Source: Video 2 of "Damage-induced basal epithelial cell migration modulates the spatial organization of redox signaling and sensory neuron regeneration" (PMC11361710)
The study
The authors injure the tail fin of anaesthetised zebrafish larvae, 3 days post-fertilization, by cutting it or by burning it with a fine cautery pen. They film the skin cells and the sensory nerve endings, and test what affects later sensory axon regeneration and touch response.

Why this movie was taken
Sensory axons run through actin-rich channels in basal keratinocytes, so the authors imaged both together after a burn. Magenta is Krtt1c19e:Lifeact-Ruby, an actin label in basal keratinocytes; cyan is Ngn1:GFP-Caax, a label for sensory neurons, here their axons. Single panel, spinning disc confocal, probably a maximum projection. Images were taken at 3 frames/min; the printed clock, read as min:s, runs from 00:00 to 32:45. Scale bar 10 µm. Arrows, where they appear, mark regions chosen by the authors. The direction of the wound, the delay between burn and first frame, and the identity of the dark areas are not stated.

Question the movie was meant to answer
After a burn, what do the basal keratinocytes and the sensory axons each do, and how does the behaviour of one compare with that of the other?

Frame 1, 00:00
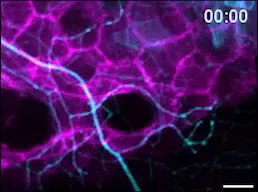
The larval fin epidermis is a thin, two-layered sheet, and its basal keratinocytes house the endings of touch-sensing somatosensory neurons. Known work shows that these axons run in channels where the keratinocyte membrane wraps them, lined with actin, so skin and nerve are mechanically coupled. In fish skin, basal keratinocytes can also become motile after injury. The movie therefore asks whether burned skin moves, and whether axons are carried along, pull free or stay put.

At this first time point, already an unknown interval after the burn, much of the sheet still holds together: Lifeact outlines polygonal keratinocytes joined along actin-rich borders. Toward the lower side, the sheet is interrupted by two rounded, Lifeact-poor areas with actin-rich margins and gives way to a region with little signal. These could be gaps, dead cells or cells not expressing the reporter.

The axons still form long, continuous stretches. A thick axon bundle or branch crosses the sheet and continues into the Lifeact-poor region, while a finer branch curves along the margin of one rounded area, as if following the keratinocytes. Beyond the sheet, some thin branches are looped and beaded, perhaps slack or early damage, though one frame cannot show movement or degeneration.

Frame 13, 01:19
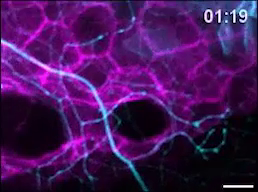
The keratinocyte sheet and its axons move together over this minute, with no clear slippage between them. Cell junctions, both rounded Lifeact-poor areas, the thick axon bundle and the fine branch along one rounded margin all shift steadily, by roughly 4-5 µm, toward the Lifeact-poor region. The keratinocytes largely keep their neighbours and polygonal outlines, though a few borders near the sheet edge look less continuous.

The skin could be advancing as a cohesive layer and carrying the axons in their channels. But the looped branches beyond the labelled sheet move by a similar amount, so tissue-wide displacement or drift of the fin fits equally well; without a fixed landmark, this interval cannot separate them. A later difference in speed or direction between skin and axon would be more telling.

The beaded loop keeps its shape and no branch visibly breaks, so axon fragmentation is not evident yet. The rounded areas neither clearly close nor enlarge.

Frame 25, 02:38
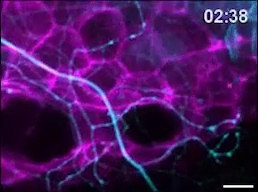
The keratinocytes and axons keep moving together toward the Lifeact-poor region, at about 3 µm/min, but the sheet now also deforms. The beaded branches near its edge move somewhat farther than the cell borders deeper in the sheet, and the rounded area beside the thick axon widens slightly along the direction of travel. Uniform drift would not produce this, so the tissue is probably being stretched, whether by keratinocytes pulling forward or by passive strain in burned fin; drift may still add to the motion.

Most axons bend and travel with the skin beside them, and branch points hold without a new break, consistent with mechanical coupling. One exception is a fine, angled side branch that projects ahead of the thick axon over the smaller Lifeact-poor area. Its tip lags, so it now stands about 4 µm ahead of the axon instead of 5 µm; it may run outside a keratinocyte channel or at another depth.

Near the sheet edge, some polygonal borders fade within about 20 s as a dense Lifeact focus appears and persists. This could be junctional actin reorganizing as cells contract or change shape, although a small focal shift could also blur those borders.

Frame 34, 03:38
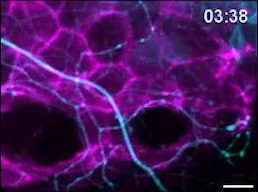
The damaged sheet edge undergoes an abrupt actin rearrangement on top of the continuing collective drift. Deeper keratinocytes and the thick axon still shift together at roughly 2.5-3 µm/min and keep their junctions. Between 02:58 and 03:18, however, Lifeact gathers into a dense, irregular patch beside the existing focus, and into smaller clumps along the cell edge next to the looped axon. The patch persists, so this is unlikely to be frame-to-frame flicker. It probably reflects local actomyosin contraction or cell rounding, although folding of the edge could also stack the signal.

The neighbouring axon deforms in the same step: its large bead jumps toward the tip, lengthening the stretch behind it and shortening the stretch ahead by about a quarter. That stretch behind also thins and dims. Axon and skin are therefore no longer simply translating here. Contracting keratinocytes may be pulling on the axon, though injury-driven axon swelling could contribute to its brighter bead. No clear break is visible.

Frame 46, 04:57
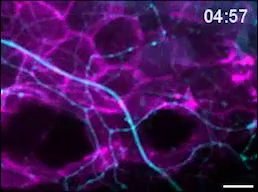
The sheet edge is being pulled outward faster than the tissue behind it, so the strain on skin and axons is rising. Deeper keratinocytes and the thick axon still travel together at about 2.5-3 µm/min, and most deeper neighbours stay joined. The edge's dense Lifeact patch and the large axon bead, however, advance roughly 7 µm in the same 79 s, with the bead's biggest step in the last 20 s. Pure drift cannot explain that gradient; pulling by motile or contracting keratinocytes could, as could passive stretch of burned tissue.

Lifeact keeps condensing: the focus beside the smaller rounded area brightens into a compact, spiked mass, and the edge patch breaks into dense clumps by 04:37. Local actomyosin contraction or collapse of damaged cells is likely, though folding remains possible.

The axon leading to the bead lengthens by about a tenth without a visible break, so it is probably being stretched along with the skin. Part of its loop is leaving the field, so its fate cannot be followed there.

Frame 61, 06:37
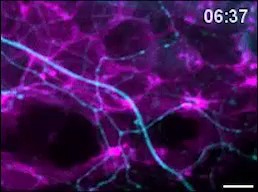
The keratinocytes deeper in the sheet now reorganize their actin too, so the change is no longer confined to the damaged edge. Most new Lifeact foci appear between 05:17 and 05:37, at cell corners, along borders and beside the thick axon, then persist or grow as several polygonal outlines fade. The spiked mass spreads into a radiating cluster. Actin probably shifts from junctional belts into contractile clusters, though loosening contacts or cell damage could look similar, and focal drift may dim some borders.

Skin and axons still travel together, slightly slower at about 1.5-2.5 µm/min, and the stretch persists: tissue nearer the edge covers about 4 µm against about 2.5 µm deeper in the sheet. The smaller Lifeact-poor area shrinks, reversing its earlier widening, perhaps as neighbouring keratinocytes spread or contract around it. The fine axon above it straightens from an arc toward the actin cluster, probably under tension, instead of hugging the margin.

The lagging side branch no longer shows ahead of the thick axon, and a small bump has appeared on the axon's rear side, probably the same branch overtaken by its parent. The thick axon and traceable branch points remain intact; the large bead has left view.

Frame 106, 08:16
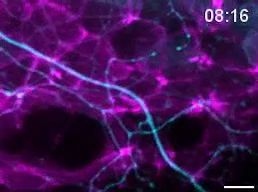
The keratinocytes keep concentrating actin where axons pass, and the axons bend around these sites as skin and nerve continue together. The stretch is now steep: tissue around and beyond the thick axon moves at about 2 µm/min, but axon and skin farthest from the edge creep at well under 1 µm/min. The radiating Lifeact cluster above the smaller Lifeact-poor area separates into two lobes flanking the fine axon, which peaks between them. Below, several fine axons still meet a Lifeact focus that becomes more compact; the authors' arrows mark both sites. Contracting keratinocytes probably gather and tug the axons there, though actin could also be accumulating around existing axon channels.

Beside the thick axon, a diffuse Lifeact patch draws into a straight band, and more foci brighten at deeper cell corners. The smaller Lifeact-poor area keeps narrowing along the direction of travel.

The bump on the rear side of the thick axon bows out progressively into an open loop, its far end lagging the parent by about 3 µm. This continues the earlier mismatch, and suggests a branch held by slower tissue or at another depth, or slack from local compression. The traceable axons gain no new break.

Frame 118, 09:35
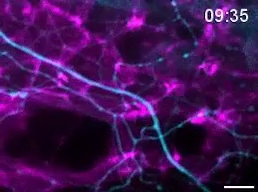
Keratinocyte actin keeps collapsing from borders into compact structures, while skin and axons still move together at about 1-3 µm/min, depending on place. The band beside the thick axon shortens and thickens into a dense clump against it, and an irregular patch near the beaded axon rounds into a Lifeact ring around a dimmer centre, mostly by 08:55. Local actomyosin contraction could produce both; the ring might also be a rounding cell or a ruffle.

Skin motion is uneven, and the axons reveal it. The paired fine branches swing steeper as their upper ends travel about 4 µm, against 1-2 µm at the lower actin focus, which loosens into several clumps. That focus probably marks slower-moving skin. The two lobes flanking the other fine axon separate, and its peak flattens slightly.

The thick axon stays continuous. The beaded axon has a gap in its label, already present at 08:16, and the link between its next two beads dims; this could be early fragmentation, or a process too thin or out of focus to see.

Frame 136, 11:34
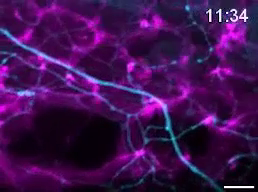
Keratinocyte contraction may now be linking up across cells while skin and axons keep moving together at uneven speed. The clump beside the thick axon lengthens, and a Lifeact strand joins it to a neighbouring focus from about 10:35, suggesting a tensioned actin bridge along or between cells. The lower focus re-condenses where the fine axons meet. Near the edge, the Lifeact ring collapses into a spiked patch, while actin beside the beaded axon builds into a large cluster, mainly after 10:35. The ring was therefore a transient stage, whether contraction or cell collapse.

The thick axon's bend travels fastest, about 6.5 µm, against about 2.5 µm at the rear of the sheet and 3 µm at the actin-rich site nearer the edge. Tissue is therefore stretched behind the bend but squeezed ahead of it, and the smaller Lifeact-poor area, which lies in the squeezed zone, loses about a third of its extent. Closure by its neighbours could contribute.

The thick axon's side loop is drawn into a longer, straighter strand, its far end moving about 1.5 µm while the parent moves 4 µm. This favours tethering in slower tissue over slack. The beaded axon's gap persists at about 8 µm without widening, though both sides move together. The link I described as dimming is clearly visible again, so it had not broken; whether the gap is a true break remains unresolved.

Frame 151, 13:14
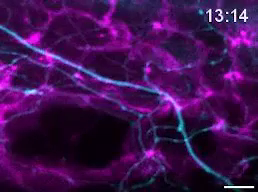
Some keratinocyte actin is now loosening from compact foci into broader sheets and streaks, while skin and axons still move together at about 1.5-4 µm/min, fastest around the thick axon's bend. The clump against the thick axon shrinks, exposing a fine axon that joins it, and the Lifeact bridge thins as it lengthens by about 2 µm. That weakens my suggestion of contraction linking up across cells, since the bridge is stretching, not shortening. After about 12:34, diffuse Lifeact spreads across part of the dark area above the beaded axon, probably lamella-like cell spreading, though tissue tilting into focus could look similar.

The thick axon's side branch does not follow. Its far end moves only about 1 µm while the parent moves about 4 µm, so the branch is drawn out to roughly 11 µm and now crosses the nearest of the paired fine branches. The tether therefore holds, and that end probably sits outside the moving skin or deeper.

The nearby beaded stretch sags into an arc beneath the spreading Lifeact, as if pushed or slackened. Its gap persists at about 8 µm. The paired fine branches and lower focus now travel at similar speeds, the smaller Lifeact-poor area keeps shrinking, and no new break is visible.

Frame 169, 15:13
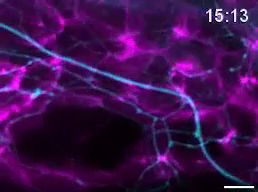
Actin is re-condensing in some keratinocytes while it flattens in others, so last interval's loosening was local and temporary. Between 13:33 and 14:13, the diffuse Lifeact above the beaded axon gathers into a dense patch and a neighbouring broad streak draws into a compact focus. That weakens my lamella reading for the first, since a stable protrusion should have kept advancing; pulsed contraction or ruffling fits better. Meanwhile, a focus beyond the thick axon's bend disperses and diffuse Lifeact spreads nearby.

The tissue is also stretching behind the bend and shortening ahead of it. Axons and skin near the bend move about 6-7 µm, those farther back only 2-4 µm, and the actin-rich site nearer the edge about 5 µm. The thick axon straightens and the larger Lifeact-poor area beneath it lengthens by roughly 3 µm, consistent with tension, while the fine axon from the thick axon to the edge-side site loses about a quarter of its span and becomes wavier, as slack would.

The beaded stretch, which joins the thick axon near its bend, curves more tightly under the dense patch, and its distal gap stays at 7-8 µm. The separate side branch farther along the thick axon is drawn out to about 15 µm as its far end still lags. No new break appears.

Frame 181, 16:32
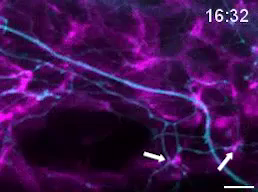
The actin foci in the keratinocytes keep redistributing, and the axons beside them change shape again as the tissue stretches behind the thick axon's bend. The dense patch above the beaded axon thins from about 15:52 into a band along the axon, whose arc flattens as its far end advances about 6 µm. Bending and unbending alongside a transient patch fits brief local contraction and release, though stretch alone could straighten it. Nearby, the compact focus beyond the thick axon draws into an oblique streak, while a broad streak past the bend shrinks to a focus only in the last 20 s.

The bend moves about 5 µm and regions farther back only 2-3 µm, so strain persists and the larger Lifeact-poor area lengthens by another 3 µm. At the arrowed sites, the lower focus and the focus near the edge each travel about 4 µm, still with the fine axons crossing them, as expected if skin and axon are coupled. The bend continues to close on the site near the edge, so the tissue between them keeps shortening. The lower focus now sits closer to one of its paired axons.

The thick axon's side branch is the exception to this coupling: its far end hardly moves, and the branch has been drawn out to about 18 µm. The beaded axon's distal gap stays near 7 µm, and no new break appears.

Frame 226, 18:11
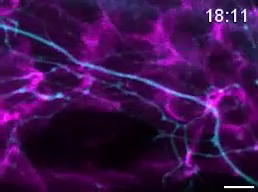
The deeper skin now begins to outrun the tissue around the thick axon's bend, while keratinocytes keep remodelling actin and coupled axons deform. Foci above the thick axon advance about 7-9 µm and the axon beneath them about 6.5 µm, but the bend only about 4.5 µm, so the stretch of thick axon between loses about 5% of its span. The axon gains a slight kink there, beside a deeper actin clump. Below, the rear margin of the larger Lifeact-poor area barely moves and the area lengthens by about 5 µm, so that part of the sheet is still stretching.

The small edge site marked earlier advances about 7 µm, reaching the limit of the field, while the thick axon crossing nearby moves only about 3 µm. The fine axon joining them straightens and its span lengthens by roughly half without a visible break, probably taking up slack as it is pulled. The lower focus draws into a strand with two denser spots, still where the fine axons meet, which favours local stretching over continued condensation.

Beyond the bend, Lifeact concentrates along the beaded axon by 17:12, then forms a ring-like margin; the axon flips from a sag into an arch over it, so it probably follows that cell's changing shape. The streak behind the bend broadens into a wedge only after 17:12, as ruffling or spreading might. The distal gap stays near 6-7 µm, so there is still no sign of spreading fragmentation.

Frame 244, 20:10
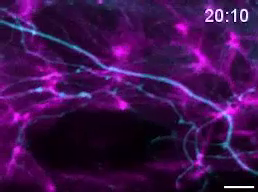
The fast-moving middle of the skin keeps closing on the tissue ahead, so compression behind the thick axon's bend grows. Keratinocyte foci beside the axon's kink advance about 9-10 µm, but the actin-rich bend and the axon just beyond it only 4-5 µm. The intervening axon loses about a tenth of its span and becomes wavier, as expected if coupled skin compresses it. Farther back, slower tissue stretches two beads on a fine axon from about 12 to 15 µm apart without a visible break. Contraction or passive recoil could produce this pattern; drift alone could not.

Keratinocyte actin also condenses again: the wedge becomes a spiky cluster and a separate focus by 19:51, weakening my spreading suggestion. Beyond the bend, the Lifeact ring flattens into a band around 19:11, and the beaded axon's arch straightens, so the axon again follows local actin shape. Its distal gap can no longer be followed, and the edge site marked earlier has left view.

The far end of the thick axon's side branch, over the larger Lifeact-poor area, stays nearly still while neighbouring branches advance. The branch now spans about 25 µm, so its far part probably slips through, or lies outside, the moving skin.

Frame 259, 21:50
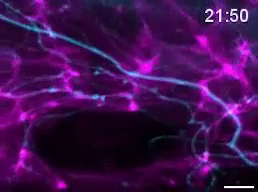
The faster-moving middle of the skin keeps closing on slower tissue ahead, so compression deepens and the coupled axons bend. Actin foci above the thick axon advance about 8-10 µm and the axon's kink about 7 µm, whereas its actin-rich bend and the neighbouring branches move only about 2-3 µm. The intervening thick axon stays continuous, but its straight-line span falls by roughly 13% and it gains a sharper corner where a Lifeact strand crosses it. The fine axon alongside steps more steeply, as buckling would produce.

The skin is also shearing: tissue bordering the Lifeact-poor area moves only about 2-4 µm, and the side branch's far end over that area remains nearly stationary. This makes uniform drift still less likely.

Among the keratinocytes, the focus near the kink halves its distance from the axon and sharpens into a spiked triangle by 21:50, while the farther cluster links to neighbouring foci around a dim area. Local contraction is plausible, but compression could also bring actin together. Below the lower focus, a beaded fine axon curls into a rounded loop from about 20:50, perhaps slack or following a rounding cell; beading alone does not establish fragmentation.

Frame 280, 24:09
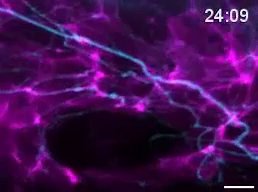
The compression is still building, because fast-moving skin keeps pushing into slower tissue ahead and deforming the coupled axons. Foci behind the thick axon's kink advance about 9-10 µm and the kink about 9 µm, but the actin-rich bend only 2-3 µm. The thick axon between kink and bend loses nearly another fifth of its straight-line span, and the kink steepens into a step. Just beyond the bend the axon folds into a tight hook, yet it stays continuous.

Keratinocyte actin changes along with this. The focus beside the kink disperses, and the axon's corner softens as its Lifeact spot fades by 23:49, as if actin had been locally holding that bend. From about 23:09, Lifeact brightens along the Lifeact-poor area's margin toward the edge, possibly from recruitment or crowding. That area's rear margin advances about 4 µm, shortening it and ending its long growth.

The nearly stationary end of the side branch over that area still does not follow the skin. The beaded loop narrows into a teardrop pinched at the lower Lifeact focus, which fits slack in an axon held there.

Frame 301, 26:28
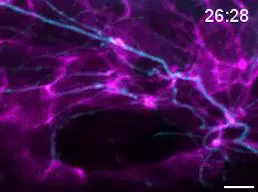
The deeper keratinocytes push forward faster while the tissue at the bend has almost stalled, so compression now spreads back along the thick axon. Its deeper branch point and the Lifeact focus there advance together by about 12 µm, supporting coupling, against about 6.5 µm at the kink and almost nothing at the bend and hook. The span behind the kink shortens by about a fifth and that ahead by about a sixth without a break. The rear span stays nearly straight, so the axon may be shortening elastically, tilting or folding in depth, or sliding along its channel.

A Lifeact focus reaches the axon's softened corner, which sharpens again, consistent with actin locally holding or indenting it. Beyond the axon, broad Lifeact patches give way to net-like, partly polygonal outlines, mainly after 25:08. Keratinocytes may be rebuilding cortical actin, though a focal shift could also reveal borders.

The teardrop loop opens and dims, perhaps by unfolding or leaving focus; fragmentation is not established. The side branch's far end over the Lifeact-poor area still lags, moving only about 1-2 µm.

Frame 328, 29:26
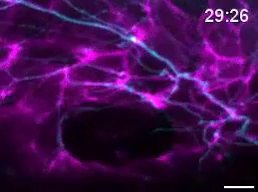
The stall now spreads back from the bend to the kink, so compression concentrates behind the kink. That structure moved about 6.5 µm last interval but now only 2-3 µm, all before about 28:07, while the deeper branch point still advances about 7 µm, slowing as it goes. The span between shortens by roughly another sixth without a visible break. A fine branch beside it bows into a curve, and the axon behind the branch point arcs gently, as expected if coupled skin buckles its axons.

Keratinocyte actin also reorganizes. From 27:47 to 28:27, diffuse Lifeact sharpens into straight bands linking several foci into a polygonal outline, which persists. This supports rebuilding of cortical or junctional actin, although compression or focal change may help reveal it. The focus near the branch point slips from ahead of it to its flank, mostly after 28:46, so that actin is not rigidly fixed to the axon.

The Lifeact-poor area shortens from both ends, probably through crowding or closure. The side branch's far end over it still does not advance with the skin. The bend itself shifts about 2 µm sideways and has stopped advancing, so the forward movement is nearly spent.

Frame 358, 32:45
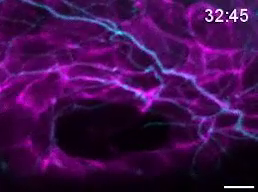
The skin's forward push has ended and the tissue now moves back from the edge, carrying its axons. The deeper branch point retreats about 4-6 µm, mostly after 31:25, whereas the kink starts back earlier and covers about 5 µm; the bend and hook move only 3-4 µm. This gradient suggests relaxation or elastic recoil, probably added to a fin-wide shift, since the side branch's far end over the Lifeact-poor area, nearly still until now, also moves about 3 µm. The thick axon's span between kink and bend lengthens slightly, so compression is easing, but its folds remain.

Keratinocyte actin relaxes too: foci beside the branch point and deeper in the sheet disperse by 32:05, leaving more diffuse Lifeact and rounded or polygonal outlines. One focus instead extends a point over the Lifeact-poor area by 31:05, perhaps a protrusion. That area stops shortening, which weakens my closure suggestion.

The thick axon stays continuous to the end. Axons therefore mostly follow skin movement and deformation here, and widespread fragmentation is not evident within these 33 minutes; the movie cannot show later degeneration or function.

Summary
Sensory axons run through actin-lined channels in basal keratinocytes, so skin movement should be transmitted to them. At 00:00 the keratinocytes form a polygonal sheet with actin-rich borders. Skin and axons then travel together toward the Lifeact-poor side and edge, at about 3 µm/min at first, about 2 µm/min from roughly 05:00 to 11:00, and about 3 µm/min again near 15:00-22:00. From 03:18 at the edge, and 05:17 deeper in, border actin gives way to spiked foci that form, split and disperse within minutes, probably through pulsed contraction or cell damage.

Motion is uneven. From 01:19 to about 16:30 the sheet is stretched along its travel, the rear moving as little as a quarter as far as the front, and the larger Lifeact-poor area lengthens until 20:10-21:50. Ahead of the thick axon's bend the tissue already shortens from about 09:35, as the smaller Lifeact-poor area shrinks away. From 16:32 deeper skin outruns the bend, and the thick axon is compressed into a kink and a hook; compression then spreads backward as the front stalls (26:28-29:26). By 32:45 the skin moves back, many foci have dispersed and polygonal outlines are visible, although these may be newly arrived cells. The thick axon stays continuous throughout.

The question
After the burn, keratinocytes move collectively while reorganizing their actin, and the axons mostly move with them: averaged over the axons, neighbouring Lifeact and axon label differ by at most about 0.5 µm per interval while the tissue travels several µm (00:00-26:28). Where skin deforms unevenly, axons stretch, bend or fold; 21:50 and 32:45 show this best. The axons therefore look largely like passengers, with one clear exception.

The movie answers clearly that the two move together, but only partly why. Differential strain excludes pure drift, and in the study's other recordings keratinocytes advance by several µm/min after a burn but hardly move after transection, beyond its first minutes, or after a burn in isotonic medium, so the movement depends on the wound and its medium. Active migration still cannot be separated from passive tissue displacement here. Nor does the movie show whether this movement damages axons or affects their later regeneration.

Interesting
1. One side branch of the thick axon does not ride with the skin. Its far end lags from about 02:38 and is nearly fixed from 08:16 to 29:26, while its parent moves on and draws it out from about 3 to 25 µm by 20:10 without a visible break. That end may lie outside a keratinocyte channel, on a slower layer or at another depth. The lag is clear, the cause uncertain; that the early angled branch and the later loop are the same is probable. Z-resolved imaging with membrane and channel markers would test this.

2. Actin foci repeatedly coincide with axon crossings and bends, and one corner softened as its focus faded, then sharpened when another arrived (21:50-26:28). Keratinocytes may grip or indent axons there. Confidence is low to moderate, since compression could bring both together and one focus slipped past a branch point. Myosin imaging and focal laser ablation, watching for axon recoil, would test it.

3. The thick axon between kink and bend shortens from about 48 to 23 µm (16:32-29:26), yet its traced path stays nearly as short as the straight line, so folding within the plane explains little of it. It could tilt or buckle in depth, shorten elastically, or slide along its channel past the kink. The shortening is well supported, the mechanism is not. Three-dimensional tracing with microtubule and mitochondrial markers, followed by later imaging of the same axon, would separate these and show whether folding predicts degeneration.

